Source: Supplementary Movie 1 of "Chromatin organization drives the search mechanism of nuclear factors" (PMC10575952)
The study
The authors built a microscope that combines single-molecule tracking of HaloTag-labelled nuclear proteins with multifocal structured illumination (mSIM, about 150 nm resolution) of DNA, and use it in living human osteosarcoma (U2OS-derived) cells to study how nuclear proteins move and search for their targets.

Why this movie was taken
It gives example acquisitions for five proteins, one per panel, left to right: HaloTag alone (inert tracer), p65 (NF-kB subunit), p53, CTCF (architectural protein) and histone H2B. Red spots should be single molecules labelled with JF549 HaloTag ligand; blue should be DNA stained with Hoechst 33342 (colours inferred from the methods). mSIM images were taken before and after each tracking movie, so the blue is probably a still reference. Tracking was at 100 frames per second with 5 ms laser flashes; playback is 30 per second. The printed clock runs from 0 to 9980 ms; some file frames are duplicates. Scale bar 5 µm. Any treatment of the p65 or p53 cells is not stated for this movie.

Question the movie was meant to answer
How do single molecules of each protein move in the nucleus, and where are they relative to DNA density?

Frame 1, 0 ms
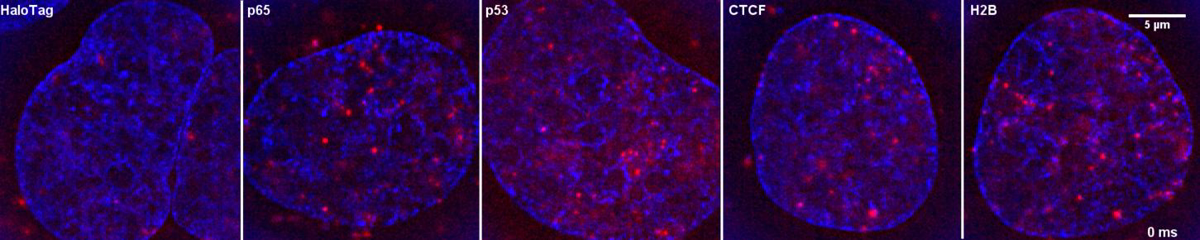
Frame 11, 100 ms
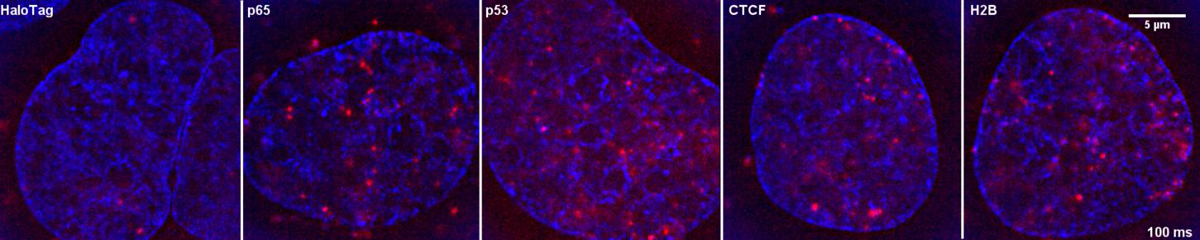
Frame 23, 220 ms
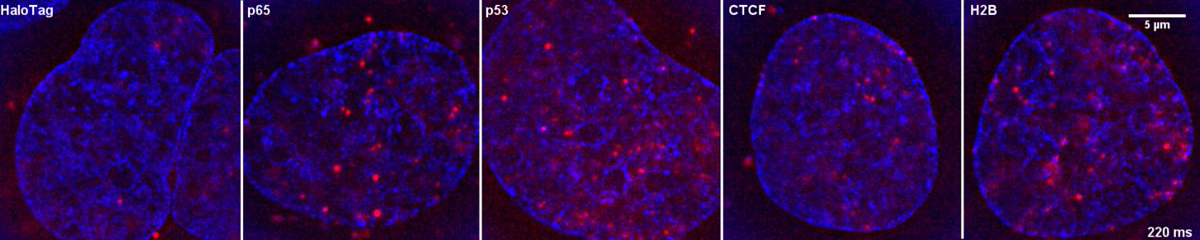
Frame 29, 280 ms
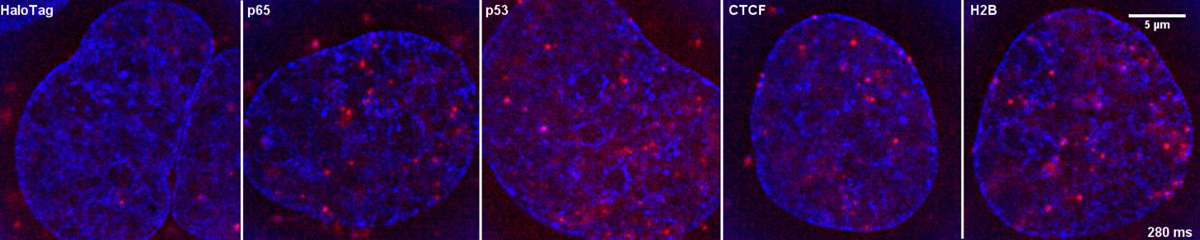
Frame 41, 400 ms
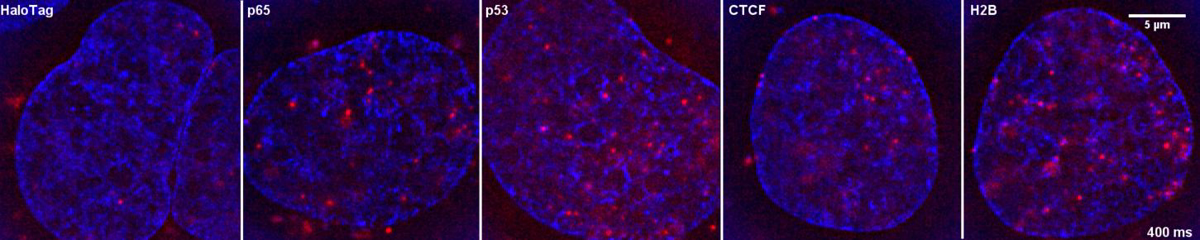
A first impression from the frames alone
A few p53 sites are held or re-occupied for seconds while most p53 turns over. Seen: the notes follow the nucleolar-ring site to about 4400 ms, but the close-ups suggest it is not alone. A dim compact p53 signal just inside the upper envelope is at the same place in nearly every sampled view from 0 to 4560 ms. Another, beside the DNA rosette, recurs from 0 to about 2000 ms. A mid-nuclear one recurs from about 400 to 2840 ms, and again near 5300 ms. Most other p53 changes place between views. Established: p53 usually stays on chromatin for seconds or less. Inference: a small set of chromatin sites may hold p53 for much longer, or capture it repeatedly. Constant dim brightness fits single dyes; stuck dye or aggregates remain possible.

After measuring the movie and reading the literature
A few p53 molecules stay put for seconds
In one cell, 6 of 413 p53 tracks stayed at one nuclear spot for 2 seconds or more, which fits the already published seconds-long binding of p53 and does not show that particular sites hold or recapture it.

p53 finds its genes by moving through the nucleus and pausing on chromatin. The first reader saw a few p53 spots staying put for seconds and asked whether special sites hold or recapture it. The tests that could prove this, a non-binding p53 and untagged dye-treated cells, are not in these movies.

The spots are there. Beside the probable nucleolar ring, one emitter lasts from 0.28 to 4.48 s and ends abruptly. The envelope spot lasts from the start to 4.7 s, the rosette spots to 2.1 and 3.0 s, and the mid-nuclear spot from 1.26 to 5.04 s. The mid-nuclear spot does not return near 5.3 s, and the ring's later weak signal is a second emitter about 0.2 um away. They are rare: 6 of 413 tracks in this one nucleus last 2 s or more.

Nothing shows that these sites are special. Once a p53 track has lasted 0.5 s, its further survival cannot be told apart from CTCF or H2B (p = 0.44 and 0.33, with wide intervals), although it differs from p65 (p = 0.03). Histones normally stay far longer, so I infer that the dye and the focal plane end many tracks.

Recapture is not supported. New p53 tracks start 0.3-2 s after a long one ends in 1 of 19 cases, against 0.57 expected. At 120-300 ms there is an excess (2 of 19 against 0.09), but H2B and CTCF show it too, as blinking or tracking breaks would produce.

Several results count against even the simple reading that these are bound p53. HaloTag alone gave 0 of 34 tracks of 2 s or more, but only 0.5 were expected, so it does not exclude stuck dye; the paper reports an apparent bound fraction of 0.11 for it. Long p53 tracks are not in denser DNA, whereas CTCF and H2B ones are and the paper's pooled bound p53 is slightly enriched there. Only 12 of 19 track ends are sharp. Movie 2's p53 gave 0 of 77 tracks over 1 s, with about 3 expected and another dye.

The source paper already separates and maps bound p53, without per-site dwell times in what I read. The nearest paper I opened measured p53 binding averaging 3.1 s, with a long-lived part assigned to specific sites. What is seen is a few stationary spots; chromatin binding is likely but untested, and special sites are unproved.

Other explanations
1. Stuck dye or aggregates, about 18% for the named sites. For: stationary spots lie outside nuclei in the p65 and CTCF panels; four dim p53 positions never disappear; the HaloTag control has no power. Against: the named sites do disappear, mostly sharply. Decisive test (untagged cells) unavailable.

2. Repeated capture at the same sites, about 7%. After removing persistent positions, new tracks start 120-300 ms after the end of a p53 track >=1 s in 2 of 19 cases (null 0.09, p = 0.002), but at 300-2000 ms in 1 of 19 (null 0.57, p = 0.44). H2B gives 7/51 and 16/51 (nulls 0.39, 2.16), CTCF 3/21 and 3/21, p65 1/14 and 3/14. The short-gap excess is real, but blinking, focus changes and tracking breaks explain it without exchange; the movie cannot separate these. With 19 events a modest late return could be missed. Ring's shifted second emitter is the only individual candidate.

3. Blue bleed-through or fixed pattern, <2%: red sites vanish under steady blue.

4. Chance overlap of diffusing molecules, about 3%: kymographs show near-continuous lines, but linking errors did join the two ring emitters.

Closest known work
PMC5567047 (Loffreda 2017; opened by keyword passages), nearest: live single-molecule HaloTag-p53; bi-exponential binding times, mean 3.1 +- 0.5 s unstressed and about twice that 2 h after irradiation; long-lived part assigned to specific response elements, as the mSB mutant lacks the IR-induced long tail; dye-treated parental cells checked. Same: protein, tag, seconds-long minority. Differs: MCF-7 cells, TMR, 10-25 fps, bleach correction, no site map. Left as new here: only the uncorrected durations and positions of a few tracks in one cell.

PMC10575952 (source; text by passages, all main figures opened): same movie and bound class, no per-site dwell in what I read.

PMC10954219 (abstract only): H2B and regulators share two low-mobility states; p53 not named in the abstract.

PMC4454023 (abstract only): CREB stays longer on its target sequence than on unrelated sequence.

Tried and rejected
- Raw detections in the 2 s after a long track gave a p53 excess (21.6 vs 1.3 locally), but CTCF (19.3) and H2B (14.5) did too and persistent spots inflate it; replaced by new-track counts, then repeated without persistent positions.
- My first report used the HaloTag panel as evidence against free dye; a power check showed it is uninformative, so that claim is withdrawn.
- The ring's 6.4 s track is two emitters.
- First count of 14 p53 tracks >=2 s fell to 6 after removing dim and persistent positions.
- Gaussian widths (1.7-2.7 px) did not prove single-dye spots.

